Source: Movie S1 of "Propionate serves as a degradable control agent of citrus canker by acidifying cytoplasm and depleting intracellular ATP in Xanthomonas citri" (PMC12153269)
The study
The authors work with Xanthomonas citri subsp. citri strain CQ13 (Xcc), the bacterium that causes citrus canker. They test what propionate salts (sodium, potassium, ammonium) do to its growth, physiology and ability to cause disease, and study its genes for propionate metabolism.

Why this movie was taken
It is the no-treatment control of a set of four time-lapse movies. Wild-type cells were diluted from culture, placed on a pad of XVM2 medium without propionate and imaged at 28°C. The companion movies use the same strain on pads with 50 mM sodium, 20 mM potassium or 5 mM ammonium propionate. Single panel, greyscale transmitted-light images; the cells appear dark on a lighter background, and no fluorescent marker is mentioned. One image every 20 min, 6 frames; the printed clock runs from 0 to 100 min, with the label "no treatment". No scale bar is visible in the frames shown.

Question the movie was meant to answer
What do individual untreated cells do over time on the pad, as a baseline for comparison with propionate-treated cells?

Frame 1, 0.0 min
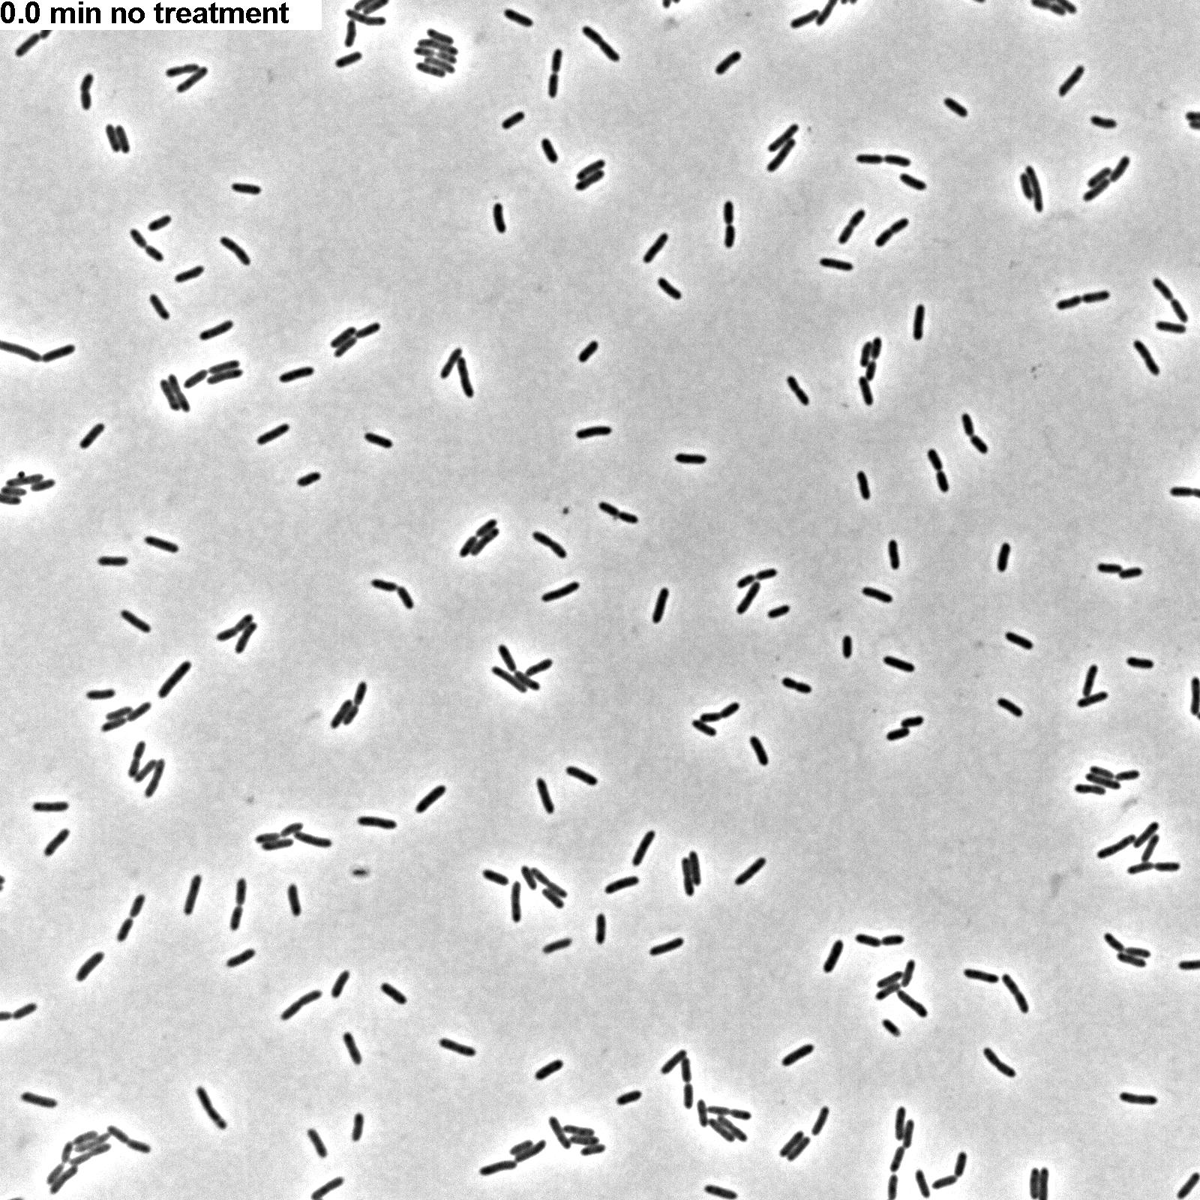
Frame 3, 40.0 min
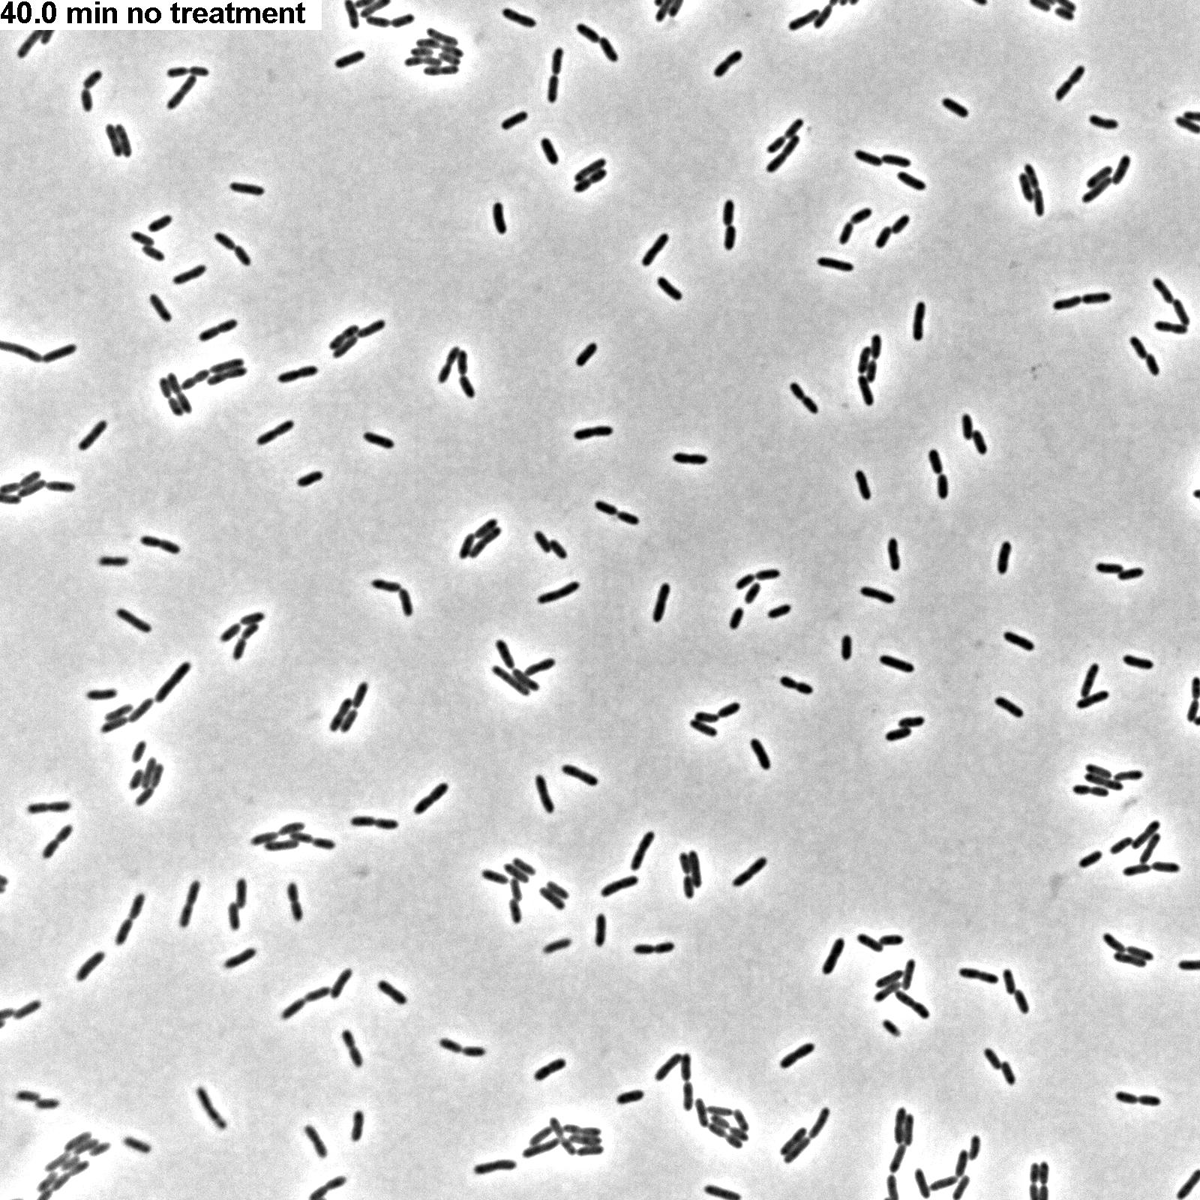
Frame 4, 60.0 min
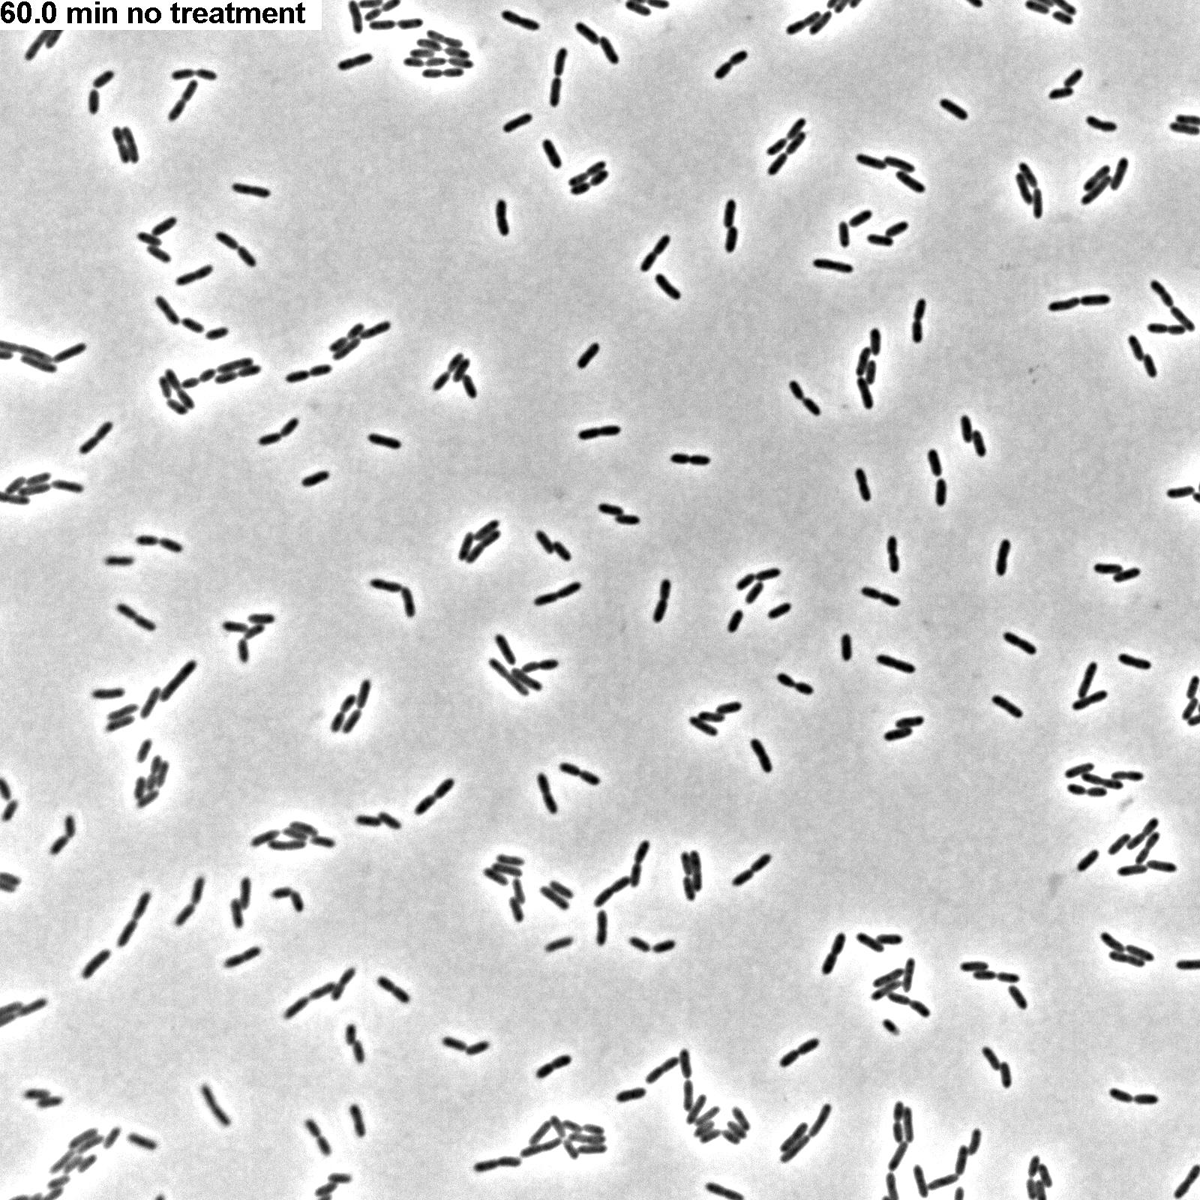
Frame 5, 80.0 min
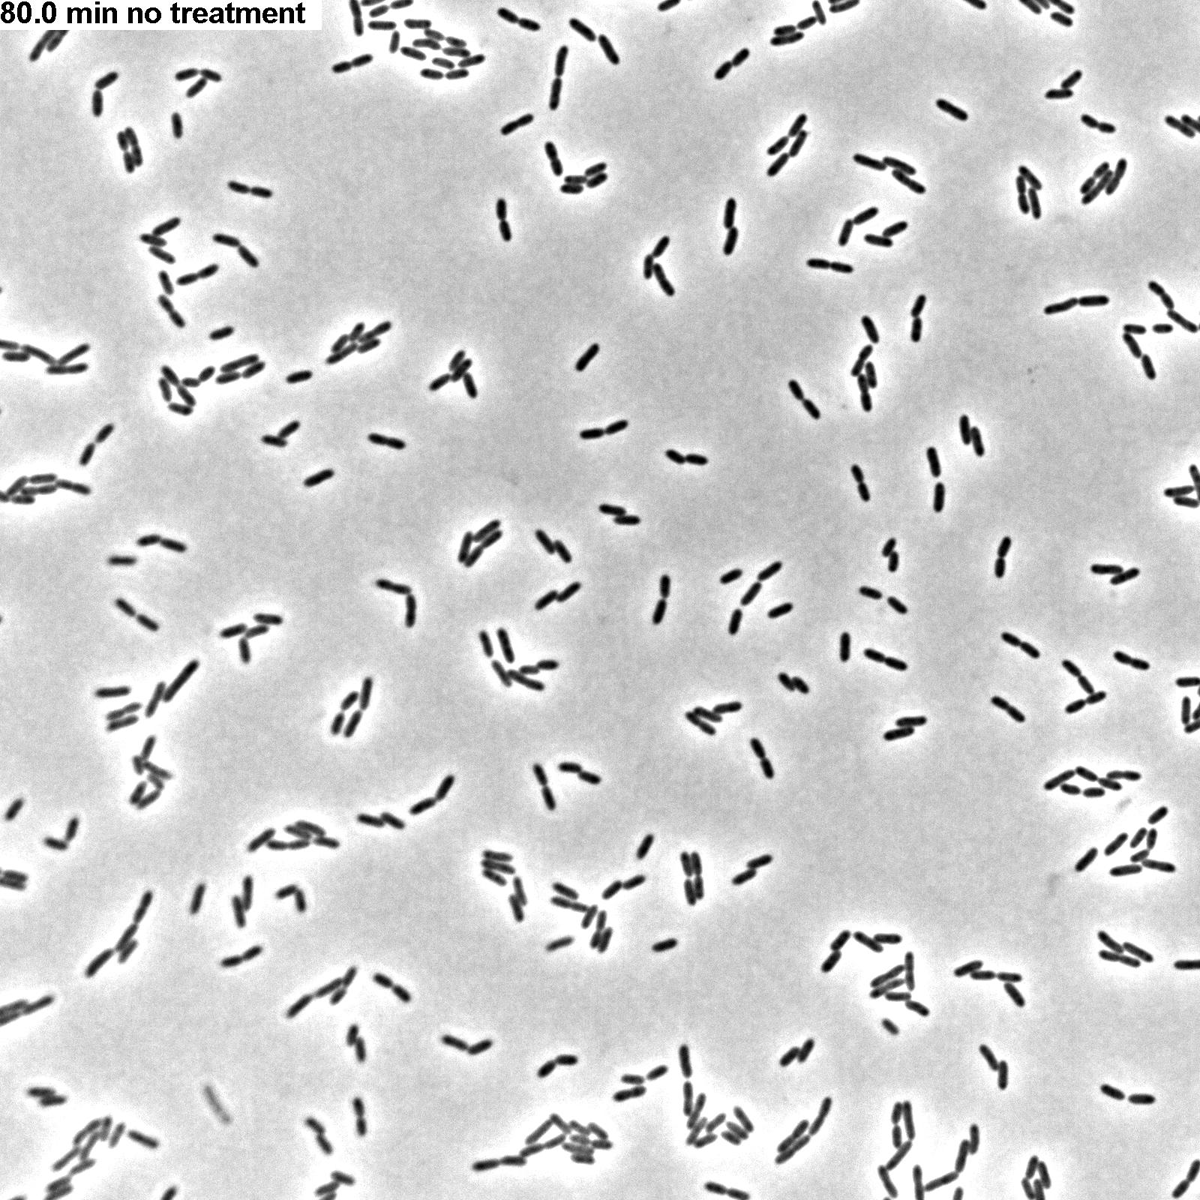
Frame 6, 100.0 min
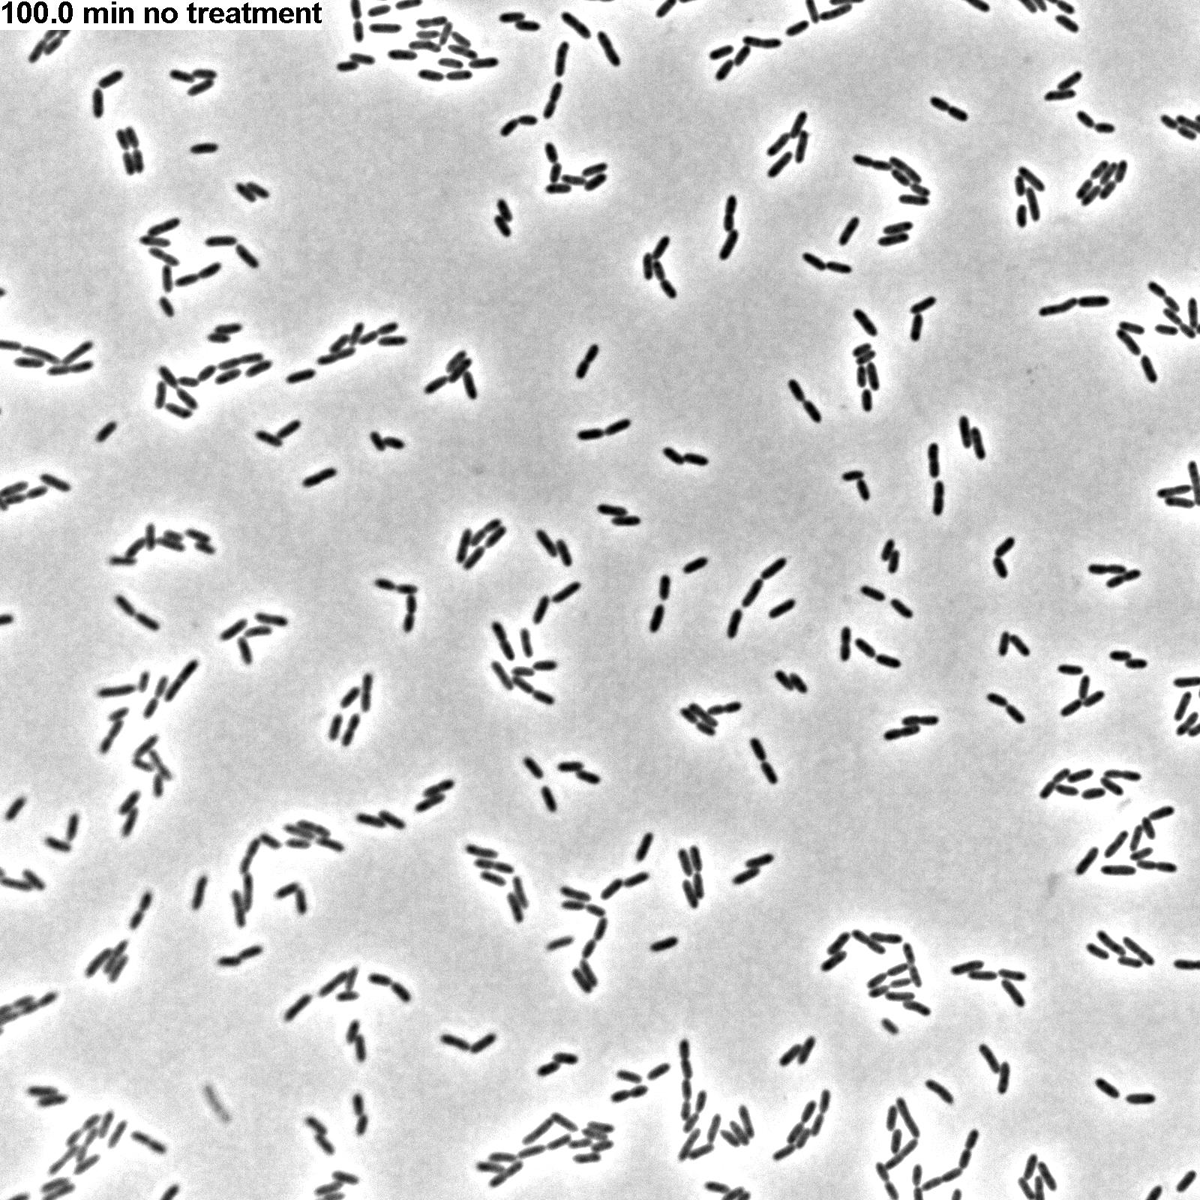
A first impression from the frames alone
After division one sister stays in place while the other disappears from the spot. Seen: the end-to-end pair below the upper-left cluster is two cells at 60 min and one at 80 min. The diagonal pair near the left edge is two cells at 80 min and one at 100 min. In both cases the remaining cell keeps roughly its position and angle. Established: Xanthomonas carries a single polar flagellum and can twitch with type IV pili, and in other polarly flagellated bacteria such as Pseudomonas aeruginosa division on a surface can give one sessile and one motile daughter. Inference: the sisters may inherit unequal adhesion or motility machinery, so untreated X. citri may show a stay-or-leave split at division. Random detachment of one weakly held cell is the simpler alternative.

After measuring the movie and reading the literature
A few citrus-canker cells leave their sisters
In the untreated movie about seven sister pairs lose one cell between 20-minute frames, but most pairs stay together, where most of the lost cells go cannot be told, and rare independent moves would give the same pattern as an inherited stay-or-leave split.

The tests that would decide the idea cannot be run: pole age of the leaver, second-scale imaging and pilus or flagellum mutants. What can be checked is whether sisters vanish, how often, and whether chance explains it.

They do vanish. The diagonal pair near the left edge loses its lower member between 80 and 100 min, and two end-to-end pairs below the upper-left cluster each lose one between 60 and 80 min. I count seven pair-to-one events in the last two intervals, two of them right of centre. One lies in what appears to be the paper's own Fig 1G control crop. In all, 12 hand-checked losses occur among 585 cell-intervals, about 2%.

Most pairs stay. After drift correction 257 isolated pair-intervals keep both cells, five are flagged as losing one (two clean) and none loses both. At 2% per cell, independent moves would almost never remove both sisters, so "one stays" says little. Lone cells were lost at least as often as paired cells (2 of 73 against 4 of 360, P 0.27), although both lone cells had just separated or moved. One edge pair left together.

Where do they go? Two cells can tentatively be followed over two short steps. But my first impression of general short-range relocation did not hold: only 5 of 12 lost cells have a newly placed cell within 60 px, about two expected, and the distance test gives P 0.048 and 0.19 in the two intervals. The other seven could have crawled further, joined a group unseen, or floated off. Cell area does not fall.

One result favours a distinct cell state: of 14 cells newly placed at 80 min, 3 were lost again by 100 min, against 4 of 291 others (P 0.002). Weak adhesion would explain it, and it does not test inheritance.

Mechanical causes remain serious. Departures start when the field begins to deform unevenly, yet the nearest staying neighbour moved under 5 px in 9 of 12 cases. The propionate movies show no departures, 0 of 3, but those cells barely grow.

X. citri is already known to separate and migrate singly by type IV pili on pads, and unequal sisters are established in Pseudomonas aeruginosa. The paper comments only on division time and elongation. I judge this an ordinary sight: real departures in one control field, cause untested, with crawling the likeliest and an inherited split possible but unsupported.

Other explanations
1. Detachment and swimming or floating off, about 20%. For: 7 of 12 losses lack a nearby destination; some arrivals, e.g. a long cell at (940,1090), lack a nearby source. Against: no net loss of cell area; the movie cannot see cells between frames. 
2. Passive displacement (division buckling, capillary flow, pad deformation), about 22%. For: departures begin in the interval when the field starts to deform; treated pads show essentially no drift and no departures. Against: nearest neighbours mostly moved under 5 px; events also occur on the less deformed right. 
3. Inherited motility or adhesion difference between sisters (reader's), about 8%. For: one sister usually stays; 3 of 14 cells newly placed at 80 min were lost again by 100 min against 4 of 291 others (Fisher P 0.002), a hint of a persistent loose or moving state. Against or limiting: that test does not show inheritance, the newly placed set mixes movers with pushed or divided cells, and weak adhesion would give it too; over 95% of isolated pair-intervals keep both; no excess loss in pairs over lone cells; one edge pair left together. 
4. Segmentation, drift or focus artefact: excluded for the named pairs; accounts for several automatic flags and most 40-60 min losses.

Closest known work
Nearest: PMC8389850 (opened): wild-type X. citri cells separate and migrate alone or in small groups at the agar-glass interface and twitch on agar/agarose pads, T4P-dependent. Same species and similar pad; it does not, in the passages read, score sisters after division. What is left as new is only a count of pairs that lose a member, in one field. 
PMC5856753 (opened): E. coli and P. aeruginosa under agarose adhere more at the old pole and reposition after septation; departure not scored in the passages read. 
PMC3861689 (opened): P. aeruginosa sisters differ in c-di-GMP and motility through flagellum inheritance; the reader's mechanism in another species. 
PMC9075953 (opened): P. aeruginosa daughter c-di-GMP and fate on surfaces; cites Laventie 2019 (spreader and striker), which I did not open. 
PMC11051873 (opened): X. citri EnvC and daughter separation, not motility. 
Abstracts only: PMC7029496, PMC6615863, PMC11868832.

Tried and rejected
Claim that lost cells mostly reappear 40-60 px away: tested and narrowed, only 5 of 12. Raw overlap losses at 40-60 min as departures: mostly drift. First drift script failed and was replaced by mask matching. Flags at (792,383), (226,325), (220,1115): pivot, shifting pair, defocus. Treated movies as a motility control: confounded by lack of growth. Pole age of the leaver: not determinable. Whether the (319,370) cell joined the cluster above: ambiguous, a member there was dividing. Group of 3 or more with two members lost, (485,643) and (534,684), at 80-100 min: crowded, second one small, not counted as a sister pair.

